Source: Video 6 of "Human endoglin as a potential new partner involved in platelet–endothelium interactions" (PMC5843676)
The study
The authors test whether endoglin, a membrane protein of endothelial cells that platelets do not express, has any role in platelet adhesion. They use washed human platelets on coated surfaces and on cell layers, at rest and under flow.

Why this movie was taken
It is one of three flow tests differing only in the protein coating the microfluidic channel (BSA, fibrinogen or endoglin). This one is the endoglin coating (recombinant extracellular part of human endoglin, 7.5 µg/mL); there are no endothelial cells. Platelets are loaded with calcein (green), a dye that marks whole platelets and is not an activation reporter. They were perfused in, left without flow for 10 min, then exposed to flow at 2 dynes/cm2 for 2 min. Flow runs left to right. Single view, fluorescence microscope, 10x magnification. Frame interval and the exact period covered are not stated; no scale bar or clock is visible.

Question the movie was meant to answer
How do platelets settled on an endoglin-coated surface behave when exposed to flow?

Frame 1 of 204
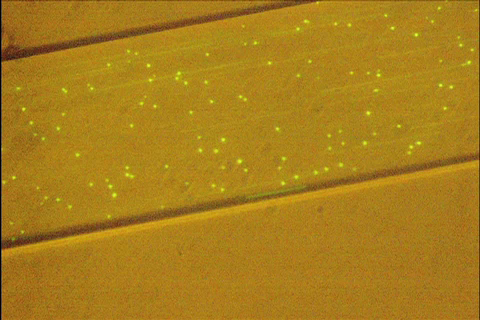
Washed human platelets lie scattered across the floor of a channel coated with endoglin's extracellular part, most of them apparently singly, although at this magnification a brighter point could be a small clump. With no endothelium and most plasma proteins washed away, the main candidate partners are the platelets' own receptors and the coating. In other work, the integrin αIIbβ3 holds platelets to fibrinogen by recognising short motifs, including RGD. Human endoglin also carries an RGD sequence, so an integrin is a plausible receptor here, but this movie cannot identify it. Ten minutes without flow lets platelets sediment and form whatever bonds they can; 2 dynes/cm2, a low, vein-like shear, then pulls on those bonds. Platelets that merely settled should roll or wash away, while firmly bound ones should stay.

Flow seems to have begun already: faint calcein streaks run parallel to the walls, as expected of platelets carried along during the exposure, while roughly a hundred others remain compact points and so are moving little or not at all. One frame cannot separate firm adhesion from slow rolling or recent settling. Calcein shows where platelets are, not whether they are activated, so the test is which points hold their place.

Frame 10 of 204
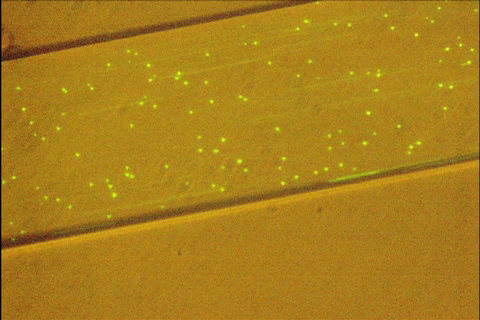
The settled platelets are holding against the flow. Practically every compact calcein point seen at the start keeps its exact place and its spacing to its neighbours, while fresh streaks keep crossing the same floor, so the fluid is moving and these cells are not. That argues against slow rolling over this interval and favours bonds strong enough to resist the drag. Which receptor forms them, and whether they depend on endoglin, needs the BSA comparison.

Platelets are carried right to left here, opposite to the stated direction: along the lower wall a bright traveller advances leftward in steps of about its own streak length, so the view is probably reversed. Its streak is shorter and brighter than most in mid-channel, consistent with slower fluid beside the wall.

One new compact point, as bright as its neighbours, has just appeared near the upstream end. It may be a platelet stopping on the coating, but only the latest image shows it, so capture is unproven. Close by, a held platelet has kept a short tail on its downstream side since the start. That better fits a trailing projection or a second cell in its lee than a stretched tether, which should extend upstream.

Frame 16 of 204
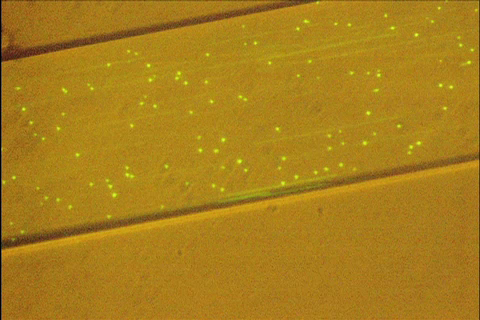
The coating holds all its settled platelets: isolated cells and closely spaced pairs keep their places while new calcein streaks pass among them. The compact point that appeared near the upstream end, just downstream of the tailed cell, is already missing from the next separate image, and no matching point lies nearby. If it was a platelet on the coating, it stopped very briefly and held through too few bonds to stay. One image cannot separate that from an out-of-plane cell or another passing particle, so it counts neither as a true capture nor as a loss from the rested population. If it was a stop, the contrast would fit stronger anchorage after the ten-minute rest, when receptors had time to form several bonds.

The bright traveller along the lower wall keeps moving right to left, each streak starting about where the last ended, so it is most simply one platelet or small group carried downstream in the slower fluid at the wall. A second, fainter streak runs beside it and partly overlaps it. Some images in this stretch are repeats, so it tests adhesion less than the frame count implies.

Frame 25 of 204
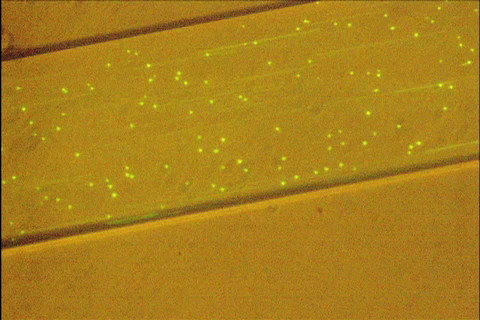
The settled platelets still hold, with no clear detachment or new capture over this interval. Isolated cells and close pairs keep the same spacing while calcein streaks from moving platelets change around them. A single weak bond would be expected to break now and then, so each cell probably holds through several bonds or a broad contact. Constant position does not show spreading or activation. The last few images largely repeat, so only two new moments are sampled and little independent time has passed.

The bright traveller along the lower wall continues leftward in even, nearly end-to-end steps. A platelet forming and breaking bonds with the wall or floor should move in fits and starts, so it is probably carried freely in the slow layer of fluid there. Streaks away from the wall also move leftward, which argues against local backflow and supports one flow direction across the channel, reversed relative to the stated one. The held cells are therefore being pulled steadily in that direction.

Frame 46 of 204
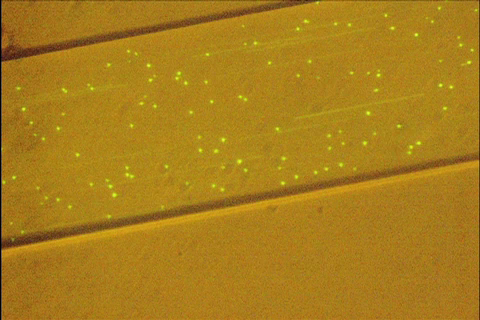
The settled platelets remain anchored, and I see no clear detachment. Singles, pairs and small groups keep their spacing while calcein streaks cross them. One broader streak, perhaps a small clump or a platelet well above the floor, sweeps over a cluster nearer the upper wall and neither dislodges it nor visibly adds to it. So the held cells show no sign here of recruiting passing platelets into a growing aggregate, though calcein cannot say whether they are activated.

The lower-wall traveller now leaves the view at its downstream end, and another follows it along the same wall in similar nearly end-to-end steps of about one streak length. Two slow platelets on one path at a steady pace suggest that the fluid, rather than intermittent bonding, sets their speed.

The tailed cell keeps its projection on the downstream side with no obvious lengthening. That still fits a trailing extension or a second cell sheltered behind it better than a tether under tension.

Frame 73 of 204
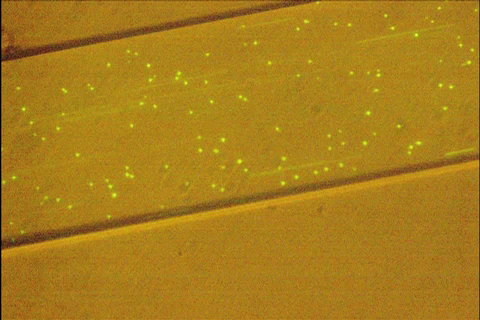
The settled platelets stay anchored, with no clear detachment: isolated cells, close pairs and the row beside the lower wall all keep their spacing. No passing platelet visibly stops either. The difference may lie in contact time. The held cells rested on the coating for ten minutes, long enough to form many bonds, whereas passing cells cross any spot very quickly and many may travel above the floor, out of reach. In other work, cells carrying αIIbβ3 stick to coated fibrinogen without an added activator (PMC3857192), and fibrinogen gathers platelets from whole blood even at low, venous shear (PMC1868016). Slow flow alone therefore need not prevent capture; few platelets touching the floor, or slower bonding to endoglin, are guesses that fit.

The moving platelets confirm the flow direction away from the wall. A mid-channel calcein streak advances leftward, each new position starting about where the last ended, and a fainter one nearer the lower wall does much the same. Streak length matches the step, so a sampling artefact is unlikely: platelets cross this view right to left.

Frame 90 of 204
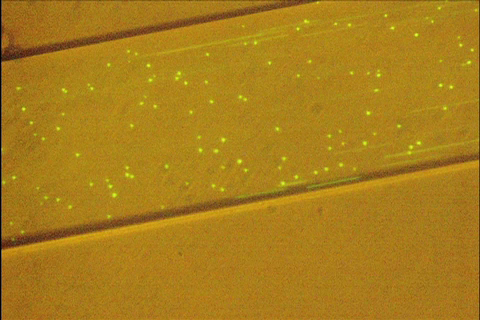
The coating keeps its population: every settled platelet I can follow holds its place, including the row beside the lower wall and the three-cell group near it, even as long calcein streaks pass close by.

The moving cells show why passing platelets are not joining them. Several travel leftward along the lower wall in near single file, each step about one streak length with no slowing, as expected of cells carried freely rather than dragging on repeated weak bonds. Their steps are roughly two-thirds of those in mid-channel, which fits drag from the side wall slowing the fluid. Even these slower platelets do not stop, though their height above the coated floor is unknown, so missed contact explains this as well as bonds that form too slowly.

These travellers may be newly perfused or washed off an unseen stretch upstream, so high retention here does not prove high retention throughout the channel.

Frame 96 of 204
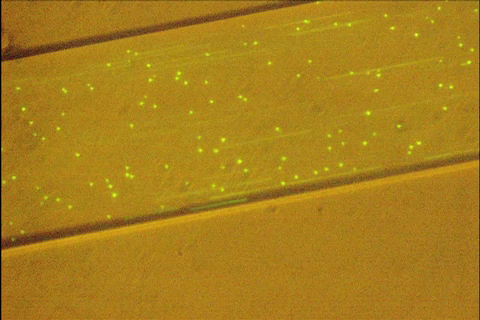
The settled platelets still hold, with no clear loss or new arrival. This stretch adds a test of whether they catch one another: one calcein streak crosses the row beside the lower wall, and another then lines up with a trio nearer the upper wall. Every held cell keeps its place, and no crossing platelet stops there.

The simplest reading is that the travellers pass above, because this view merges different heights. If some do touch, the lack of capture fits low platelet-to-platelet stickiness. In other work, aggregation usually needs activated αIIbβ3 and a bridging protein such as fibrinogen, which washing largely removes. So a platelet can grip the coating without recruiting others, though calcein cannot show its activation state.

Mid-channel and wall-side travellers each continue leftward at an even pace, so the pull on the held cells probably stayed steady. Only a few distinct moments are sampled here, making this a short test.

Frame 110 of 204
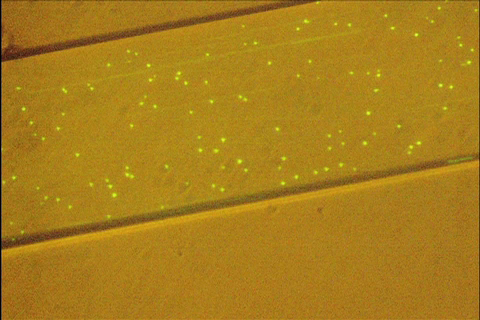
The settled platelets keep their grip: I can account for every one, faint single cells as well as the row beside the lower wall, with no clear loss or new arrival.

One traveller makes the contrast plain. A mid-channel platelet moves leftward in three nearly end-to-end calcein streaks of about equal length. The middle streak lies right across an anchored pair, yet the pair does not shift and the traveller's next step is hardly shorter. Even brief bonding should have slowed it, so it probably passed above them or touched without sticking.

Fewer platelets are now in transit, with only a few streaks left by the end. Unbound cells may be clearing from the channel, or this may be an uneven supply, since so few distinct moments are sampled. A thinner stream also makes the absence of new capture weaker evidence. It gives no hint of a surge of cells detaching farther upstream, although slow loss there cannot be excluded.

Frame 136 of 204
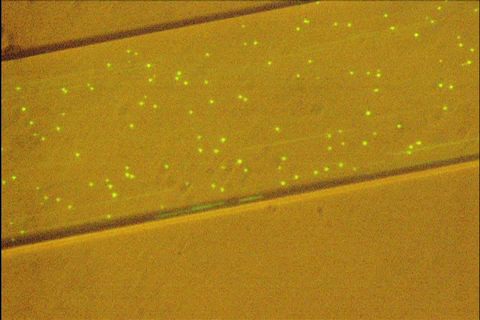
The settled platelets keep their grip, with no clear loss or capture, even where a fast calcein streak crosses the trio near the lower wall.

The travellers show how differently the fluid pulls at neighbouring positions. Along the lower wall, a short, bright streak, probably two slow platelets partly overlapping, leads a longer streak from a faster one. Their streaks then merge, and by the end the faster cell is ahead and a slow one trails as a separate short streak. The best reading is that the faster cell overtook slower ones that were probably nearer the wall or floor, where flow lags: it advances about twice as far per image as they do. The slow cells look bright probably because their dye lingers longer over each spot. The cells separate rather than travelling on together, giving no sign of lasting platelet-to-platelet bonding, though they may have passed at different depths.

Fresh streaks have also returned nearer the upper wall, so the thinner traffic I noted was probably uneven supply, not unbound cells clearing from the channel. The anchored cells are therefore still under flow, with passing platelets available but none visibly captured.

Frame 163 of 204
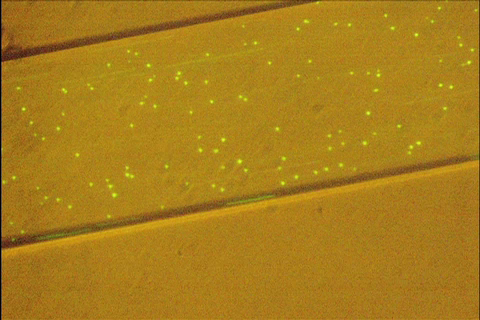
The held platelets outlast another spell of flow. I find no clear loss or lasting arrival, even when several calcein streaks cross mid-channel together or when one traveller passes the trio near the lower wall and then the neighbouring row.

The slowest travellers so far give the best test of capture from the stream. Two or more platelets creep along the lower wall in short streaks, advancing less than half as far per image as faster cells on the same path. Even so, the slowest keeps almost equal steps through several images and never pauses. Platelets this slow are probably very close to a surface, though perhaps the side wall rather than the floor, so slowness alone does not lead to bonding here.

The stress is mild, however. At 2 dynes/cm2, a platelet-sized particle on a surface should feel roughly ten piconewtons of drag, which a small number of integrin bonds could plausibly share. The hold therefore rules out mere resting on the coating, but cannot say how strong the attachment is or identify the receptor.

The tailed cell keeps its downstream projection without lengthening or breakage, so it is not being progressively drawn out. Near the upper wall too, a streak steps leftward, supporting one flow direction across the channel.

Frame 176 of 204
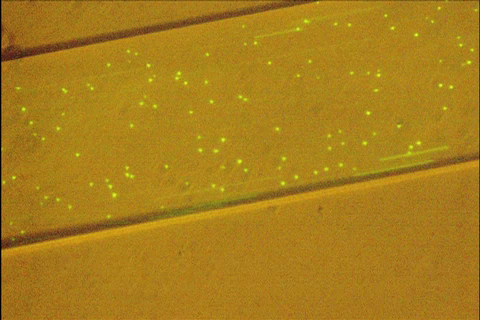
The settled platelets still hold their places, including the row and trio near the lower wall, and the tailed cell keeps its projection. I see no clear detachment or lasting arrival.

The new evidence comes from two more travellers that may be close to the coating. One leaves a narrow, bright calcein streak just beside the trio. Another leaves a shorter one whose leading end has reached an anchored cell nearer the upper wall. Both look about as sharp as the held cells, unlike the broad, blurred traveller stepping leftward along the lower wall, so they probably pass nearer the floor. The shorter streak also fits slower fluid there. This weakens my earlier suggestion that crossing platelets simply pass too high, and leaves brief contact or low platelet-to-platelet stickiness more plausible.

The slower one had already entered near the upper wall earlier in this interval, apparently on the same path, so it was moving as it approached. The one beside the trio appears only at the end. Whether the slower one stops at that cell or moves on is untested.

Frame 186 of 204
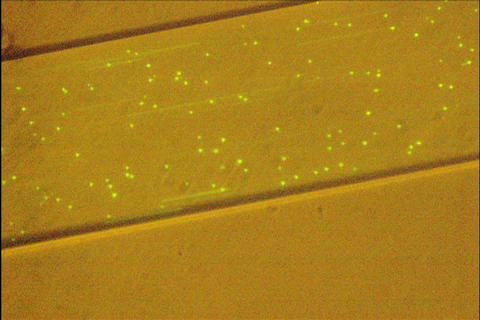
The question left open last time now has an answer: the slow traveller near the upper wall did not stay at the anchored cell its streak had reached. It moves on leftward in small, even, nearly end-to-end steps, while longer, fainter streaks pass at a similar distance from that wall. Its slowness therefore probably reflects depth: it seems to travel close to the coated floor, where fluid lags, yet shows no clear pause.

The sharper traveller at the lower wall likewise passes the trio, then the row, then a pair farther downstream, with steps about equal and no slowing. Contact is still unproven, but brief encounters at this shear apparently do not capture these two, on the coating or on held cells.

Every settled platelet I can follow keeps its place. The ten minutes of rest still best explains the difference, through time to build several bonds, although the settled cells could also be a stickier subset.

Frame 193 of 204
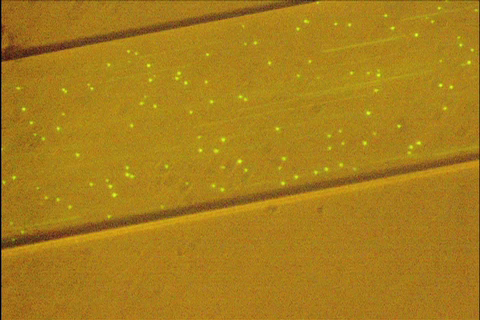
The settled platelets still resist the flow, with no clear detachment or lasting capture. The trio, the row and the pair beside the lower wall keep their spacing, and small differences among the faintest calcein points are within the flicker between images.

A new traveller near the upper wall gives another encounter test. Its streak first ends at an isolated anchored cell, then starts again just past it and runs on leftward at about full length. The anchored cell neither shifts nor holds it, so the traveller either passed above or touched without bonding. The lower-wall traveller also leaves past the pair downstream in similar steps.

Several faint streaks now share mid-channel, so platelets are still arriving and the drag probably continues. Only about three distinct moments are sampled, so this adds little to the evidence on bond lifetime. It does fit the same pattern: platelets given time on the coating stay, while passing ones are not visibly recruited.

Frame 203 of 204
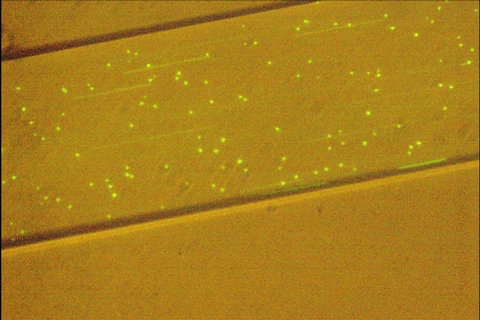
The settled platelets end the movie still gripping the coating: singles, pairs and the groups beside the lower wall keep their places, with no clear detachment or lasting capture. The traveller I was following near the upper wall runs leftward over one isolated held cell, then across a small cluster, and on past it in nearly equal steps. A second traveller crosses the same region at a similar pace, so neither shows the delay that bonding to the coating or to held cells should cause. A bright, shorter calcein streak enters along the lower wall, so slow platelets are still being carried past and the drag continues.

Across the movie, none of the hundred or so rested platelets is lost. The only candidate for a short-lived attachment was the point seen in a single early image. That shows shear-resistant adhesion on endoglin without visible aggregation. An integrin binding endoglin's RGD motif remains plausible but untested here, and specificity depends on the BSA channel. The unknown frame interval leaves the duration of this hold unmeasured.

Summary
Calcein-loaded platelets that had settled on endoglin's extracellular part held their places under flow. Frame interval is unknown, so times are frame numbers; repeats leave only about 60 separate images. Flow was already running at frame 1, when roughly a hundred platelets lay still on the coating. Through frame 203 these singles, pairs and small groups kept their positions, and none was lost. One compact point showed in a single image (frames 10–12): a very brief stop at most.

Other platelets streaked past throughout, stepping right to left. The BSA and fibrinogen movies also run this way, so the display is probably reversed relative to the stated flow. Several travellers crossed held cells without slowing or stopping (frames 97–103 and 176–203), and no aggregate grew. Ten minutes of rest probably let settled cells form several bonds, whereas passing cells had little contact time or travelled too high. In other work, platelet αIIbβ3 and α5β1 bind endoglin through its RGD motif (PMC6363663); this movie does not test that. Calcein does not report activation.

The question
Platelets settled on endoglin resist the flow: they stay in place rather than roll, detach or visibly aggregate. Frames 1, 46, 97, 176 and 203 show the same population, while changing streaks show that flow continues.

The movie answers this clearly for cells already attached when it starts, but only partly overall. Platelets lost at flow onset may have gone before frame 1, so the retained fraction is unknown, and the duration of the hold is unmeasured. The companion BSA field holds far fewer platelets, about 20, which supports an effect of endoglin on how many remain. Yet those few also stay put, so a steady hold alone is not specific. Each condition is one field with unknown loading. Receptor and higher shear are untested.

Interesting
First, rested platelets hold, while passing ones are not lastingly captured, even the slowest, which creep along the lower wall at an even pace (frames 136–156). Adhesion may need prolonged contact, or settled cells may be a stickier subset. Moderate confidence in the contrast, low in its cause. Vary the resting time, track cells in focus at the floor, and block αIIbβ3.

Second, held platelets on endoglin recruit no visible partners (frames 176–203). In the fibrinogen movie most held cells lie in one cluster, and a traveller slows, stops beside it and stays, so such captures can be seen when they occur. Endoglin may support adhesion without strong activation, or washing may have removed bridging fibrinogen. Confident about no visible growth; unsure why. Add fibrinogen or an agonist, and stain for P-selectin and active αIIbβ3 (PAC-1).

Third, one held cell keeps a short downstream tail of unchanged length from frame 1 to the end. It could be a trailing membrane projection or a sheltered second platelet. Low confidence; high-magnification membrane imaging with flow reversal would separate them.

